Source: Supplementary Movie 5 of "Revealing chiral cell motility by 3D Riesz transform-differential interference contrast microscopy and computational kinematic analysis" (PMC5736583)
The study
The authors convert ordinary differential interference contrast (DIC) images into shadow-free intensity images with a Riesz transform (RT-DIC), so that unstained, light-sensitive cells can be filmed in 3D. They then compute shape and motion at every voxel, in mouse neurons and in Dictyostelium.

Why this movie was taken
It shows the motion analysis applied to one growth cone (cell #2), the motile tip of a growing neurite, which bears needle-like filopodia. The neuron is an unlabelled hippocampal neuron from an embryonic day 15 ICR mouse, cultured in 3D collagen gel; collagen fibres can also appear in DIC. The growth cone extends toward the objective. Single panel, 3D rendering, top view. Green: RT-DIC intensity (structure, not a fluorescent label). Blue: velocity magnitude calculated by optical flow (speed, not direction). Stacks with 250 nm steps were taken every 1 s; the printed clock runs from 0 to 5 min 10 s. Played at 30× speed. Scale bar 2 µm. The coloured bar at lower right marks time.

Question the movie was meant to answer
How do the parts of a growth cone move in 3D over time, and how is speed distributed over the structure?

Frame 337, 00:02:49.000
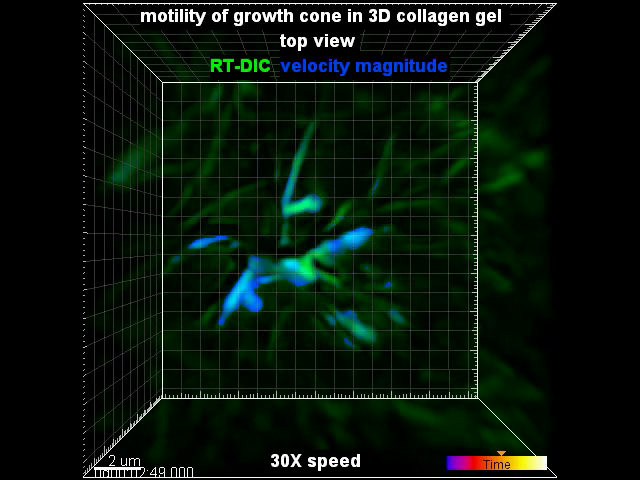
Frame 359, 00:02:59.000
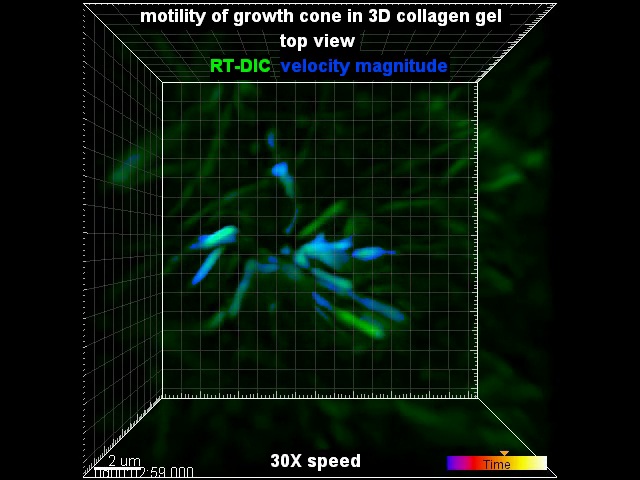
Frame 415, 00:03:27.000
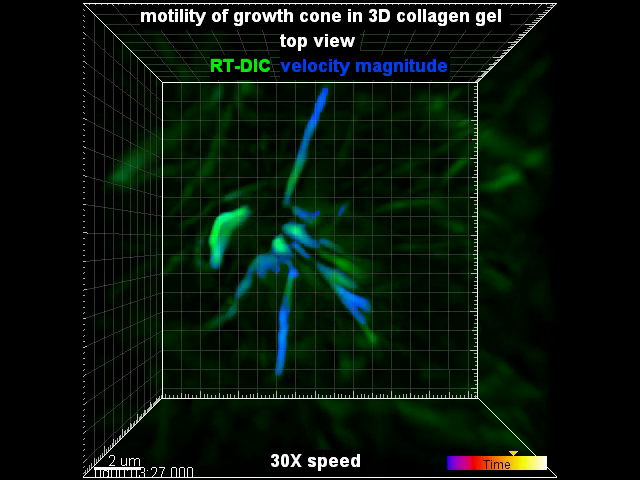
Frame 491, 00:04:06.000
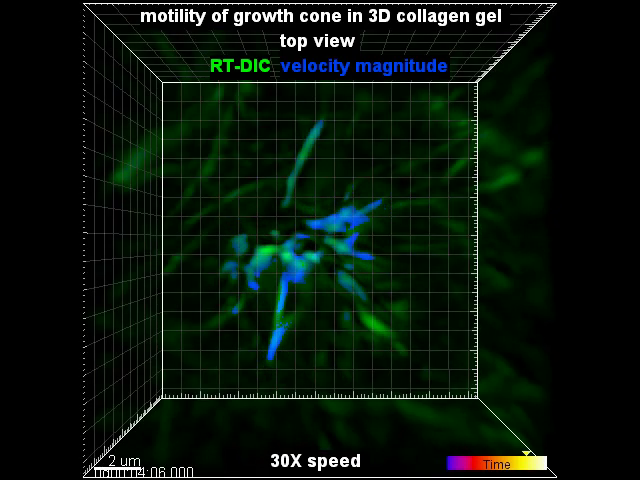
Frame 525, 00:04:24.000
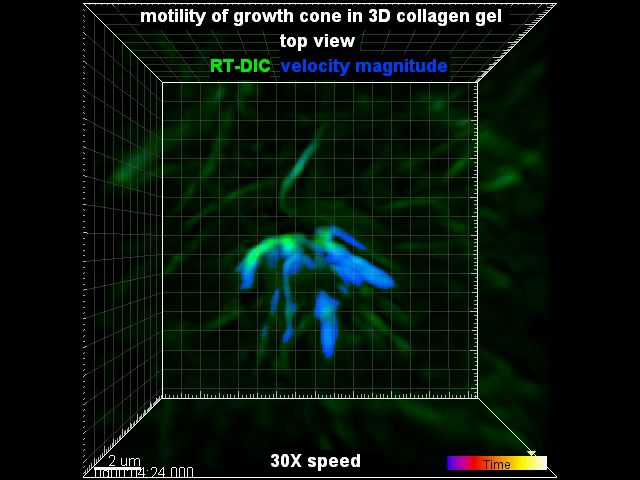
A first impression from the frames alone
Filopodia share a hinge that stays nearly fixed in the gel for about 2.5 minutes, separate from the moving core. Seen: the vertex of the upright finger and crosswise arm at 2:39-2:49, the root of the bowed and leaning filopodium at 3:21-3:27, and its inner end from 4:06 to 5:10 all lie within roughly 1 micrometre of each other. Meanwhile the core is repeatedly rebuilt, and the link between hinge and core is thin or invisible. The hinge lies close to where a faint arched strand ends. Inference: the shaft may be gripped at a collagen contact, so the visible root is an external pivot and the part beyond it can swing while the part behind turns over. This would also explain why the leaning filopodium is little affected by upheavals in the core.

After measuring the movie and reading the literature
Filopodia swing about a gel fibre contact
In one nerve growth tip, for about two and a half minutes, successive finger-like protrusions bent and swung about nearly the same spot outside the cell body, close to a fixed gel fibre that touches the protrusion in the one moment where depth could be checked.

Cause is untested here: depth could be checked at one moment only, no second 3D growth cone was filmed, and nothing was cut or blocked. What follows is one hinge in one cell.

A growth cone in collagen sends filopodia among fibres. Do they rotate from their base, or about something outside? The first reader saw a root that stays put while the core is rebuilt.

I fitted lines to the outer shaft only. In 134 of 160 frames from 2:31 to 5:10 the shaft ranges from 28 degrees left to 44 degrees right, yet the lines meet near one point, missing it by 0.12 µm on average and a nominal core point by 1.3 µm. Sideways scatter narrows to a waist there in four swinging epochs. Movie 3, the same data rendered again, agrees. Taken singly, epochs are looser: 4 of 6 lie within 0.7 µm, 5 of 6 within 1 µm, and one 1.4 µm away. Before 2:31 a weaker convergence exists 1.2 µm away, and one control filopodium below the core also has a shallow waist. So the hinge is real but not a sharp point with a clean start.

What lies there? Movie 2, a raw z-scan of this cell matching about 4:51, shows the arched strand running into the shaft at its bend in planes 30-34. Two strand points peak within a plane of the shaft; the nearest one peaks five planes higher with a broad profile. The projected junction is about 0.35 µm from the pivot. The strand has been present since the first minute, and Fig 2 marks collagen in this region.

Two corrections follow. The missing link to the core is at least partly a display effect: raw DIC shows a faint continuing shaft. And the V-shaped vertex at 2:39-2:49 is not fixed: it slides about 2.2 µm coreward in some 15 s, through the hinge, while the shaft stays laterally still. That favours a guide limiting sideways motion over a firm clamp; no clear strand bending was found, with a noisy measure.

The shaft fades or is replaced twice, so several filopodia, not one, use the place. Overlap in projection remains the main rival.

The source paper traces basal points to the bottom of the volume and draws rotation at the base; I found no mention of an external pivot, though some supplementary figure pages and Movie 7 were not viewed. Bending and rotation in collagen and discrete matrix contacts are known. What is left is a modest new case. A decisive test: track hinge and fibres in the original stacks, then cut the strand.

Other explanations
1. RT-DIC dark halo beside the core hides the proximal shaft and sets the visible root. For: shading in the upper left is described; raw DIC shows the hidden link. Against: distal fits exclude the root, and the bend is in raw DIC. Explains the gap, not the pivot. 8%.

2. Different filopodia at different depths overlapping in projection. For: the shaft fades or is replaced at 3:18-3:21 and 3:41-3:52; epoch pivots scatter up to 1.4 µm; depth was checked once; the backside view does not resolve the hinge. Against: scatter has a waist within single swinging epochs. 15%.

3. Intrinsic bend or buckle of a twisting filopodium without contact (PMC8960877). Against: same place in the gel for 2.5 min, beside a strand. 8%; twist may still drive the swing.

4. The arched strand is a filopodium or retraction fibre. Against: present from 0:00 and nearly static. 5-10%, overlapping the others.

5. Drift, repeated frames or tracker locking on the strand. Against: static strand correlation 0.93; 9 of 309 near-duplicate pairs; background subtracted and hinge pixels excluded. Under 3%.

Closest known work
Nearest opened: PMC8960877 (by keyword). Filopodia of non-neuronal cells, also in collagen I, rotate, bend and buckle; sweeping about an anchor point is discussed. Same: bending and rotation in collagen. Left as new: a shared, repeatedly used pivot part-way along neuronal filopodia at a fibre contact seen in depth at one time. Only keyword passages were read, so it may contain more.

PMC3012734 (opened by keyword): neuronal filopodia on laminin ridges scan laterally and touch ridges at discrete points. Differs: 2D, and motion measured relative to the neurite.

Abstracts or openings only: PMC4167701 and PMC6345628 (shaft adhesions in fibroblasts and in myosin-X filopodia), PMC4593642 (model of filopodia in a 3D fibre network), PMC5668372 (platelet filopodia kink fibrin fibres).

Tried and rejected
Hinge depth from backside views of Movies 3, 4, 6: too crowded. Strand deflection: noisy, phase correlation failed in several windows, and the upper-right control strand itself seemed to shift by up to about 3 px. Core centroid: inflated by peripheral filopodia, so patch correlation was used. Control filopodium below the core: shallow external waist, counted against specificity. Early frames 1-299: a looser convergence 1.2 µm away, counted against a clean onset. Tip row of the upright finger: contaminated, not used.

